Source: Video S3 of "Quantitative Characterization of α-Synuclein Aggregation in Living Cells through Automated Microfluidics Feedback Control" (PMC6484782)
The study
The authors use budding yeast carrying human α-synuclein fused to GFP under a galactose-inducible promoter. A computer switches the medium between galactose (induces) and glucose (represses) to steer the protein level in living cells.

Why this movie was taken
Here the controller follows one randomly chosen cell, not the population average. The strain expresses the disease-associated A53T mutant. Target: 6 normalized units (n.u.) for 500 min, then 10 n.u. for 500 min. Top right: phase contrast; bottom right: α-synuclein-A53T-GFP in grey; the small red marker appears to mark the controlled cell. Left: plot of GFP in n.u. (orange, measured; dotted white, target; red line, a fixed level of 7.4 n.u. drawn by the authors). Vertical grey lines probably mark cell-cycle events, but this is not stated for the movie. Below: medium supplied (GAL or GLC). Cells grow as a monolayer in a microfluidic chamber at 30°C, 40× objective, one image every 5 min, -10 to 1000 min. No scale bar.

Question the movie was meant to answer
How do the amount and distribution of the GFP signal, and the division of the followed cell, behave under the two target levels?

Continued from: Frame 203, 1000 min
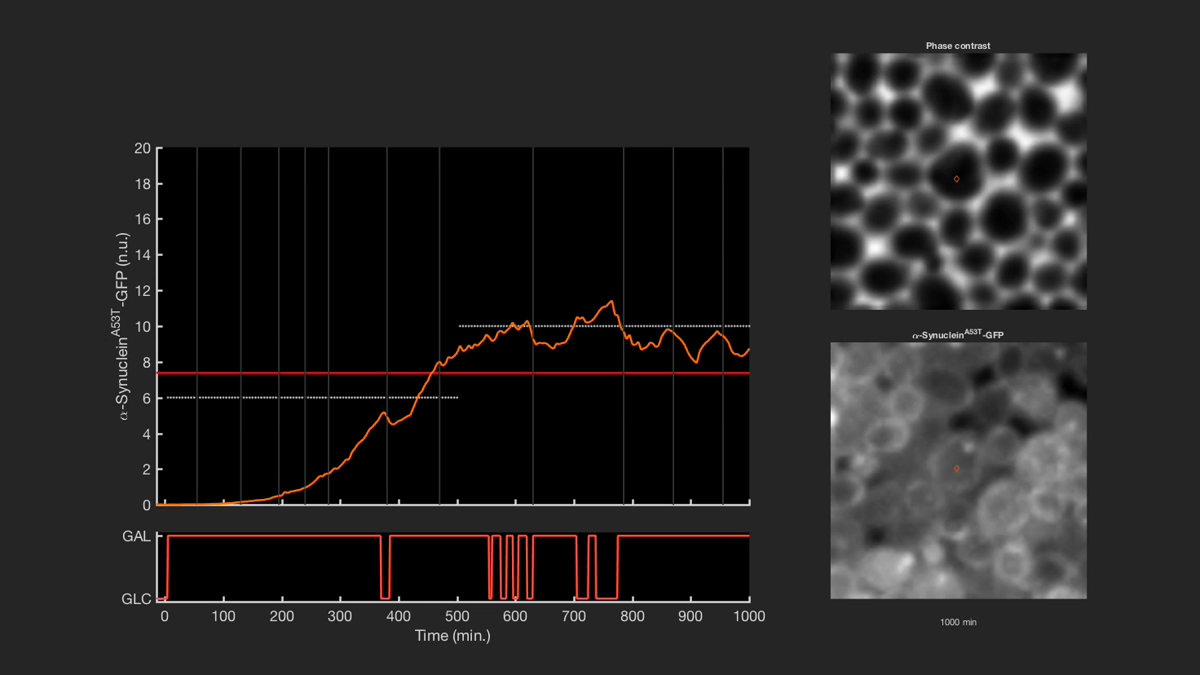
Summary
Galactose switches on α-synuclein-A53T-GFP synthesis, while glucose only stops it; existing protein must be degraded, diluted or passed to buds. Galactose arrived at about 5 min. Some neighbours responded by 25-55 min, but the followed cell stayed near 0 n.u. past 110 min, then climbed ever faster, from 0.9 (235 min) to 5.1 n.u. (375 min). It dipped during brief glucose, crossed 6 n.u. near 432 min and 7.4 n.u. near 455. It reached about 10 n.u. near 595 min, then swung between 8 and 11.4, as delayed synthesis and maturation met growth and budding. After 775 min, galactose stayed on, yet the level still rose and fell.

Many cells carried membrane rims, and brighter neighbours formed foci from about 325-345 min. The neighbour with the largest focus probably lysed at 505-510 min, together with a small attached cell. The followed cell probably held a focus from about 765 min to the end. The crowded colony kept growing, although a third, more distant cell also probably died.

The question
The movie answers this partly. The amount is clear from the plot (555, 810 and 1000 min): the cell never settled at 6 n.u., reaching it late and passing straight through, then fluctuated around or below 10. Distribution is less certain. The followed cell is dim, and its probable focus (810 min) appeared about five hours after crossing 7.4 n.u., so exceeding this level did not promptly produce a visible focus. Once present, the focus persisted to 1000 min. The vertical lines probably mark bud onset: small buds appear beside the cell near them, as in a companion movie with isolated cells. Gaps were 40-100 min before 500 min, then about 160, 155, 85 and 85. Budding slowed variably but continued. The companion cell kept gaps of 70-105 min up to about 10 n.u. and slowed past 200 min only near 14, so 10 n.u. need not slow budding. One cell, without a low-expression control, cannot separate toxicity from crowding or sugar switching.

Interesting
1. Cells sharing one medium induced at very different times (30-315 min). Long glucose growth is known to make GAL induction slow and variable, as cells must rebuild the Gal1/Gal3 feedback (PMC5293160). The difference is clear; this cause is likely but untested here. A second GAL-driven reporter without α-synuclein, tracked by lineage, would show whether the delay belongs to the GAL switch.

2. Bright edge spots preceded buds (110-170 min), probably also on the followed cell (235-260 min), and the first bud outshone its mother. α-Synuclein may ride secretory vesicles to growing buds; it colocalises with Sec4 at emerging buds in other work (PMC12514572). I am fairly confident of the spots, less so of unequal sharing. Tracking mother-bud pairs with membrane-binding mutants would test it.

3. Foci had different fates. The brightest neighbour lost its soluble GFP within 5 min but kept its focus (505-510 min), so that focus did not dissolve with the cytosol. The followed cell kept a focus for nearly four hours while budding lines continued. Foci may be stable and not lethal in themselves, with total dose or another stress deciding death. Confidence is moderate for the loss, low for its cause. A death dye, photobleaching recovery, and vesicle and Hsp104 markers would distinguish these.

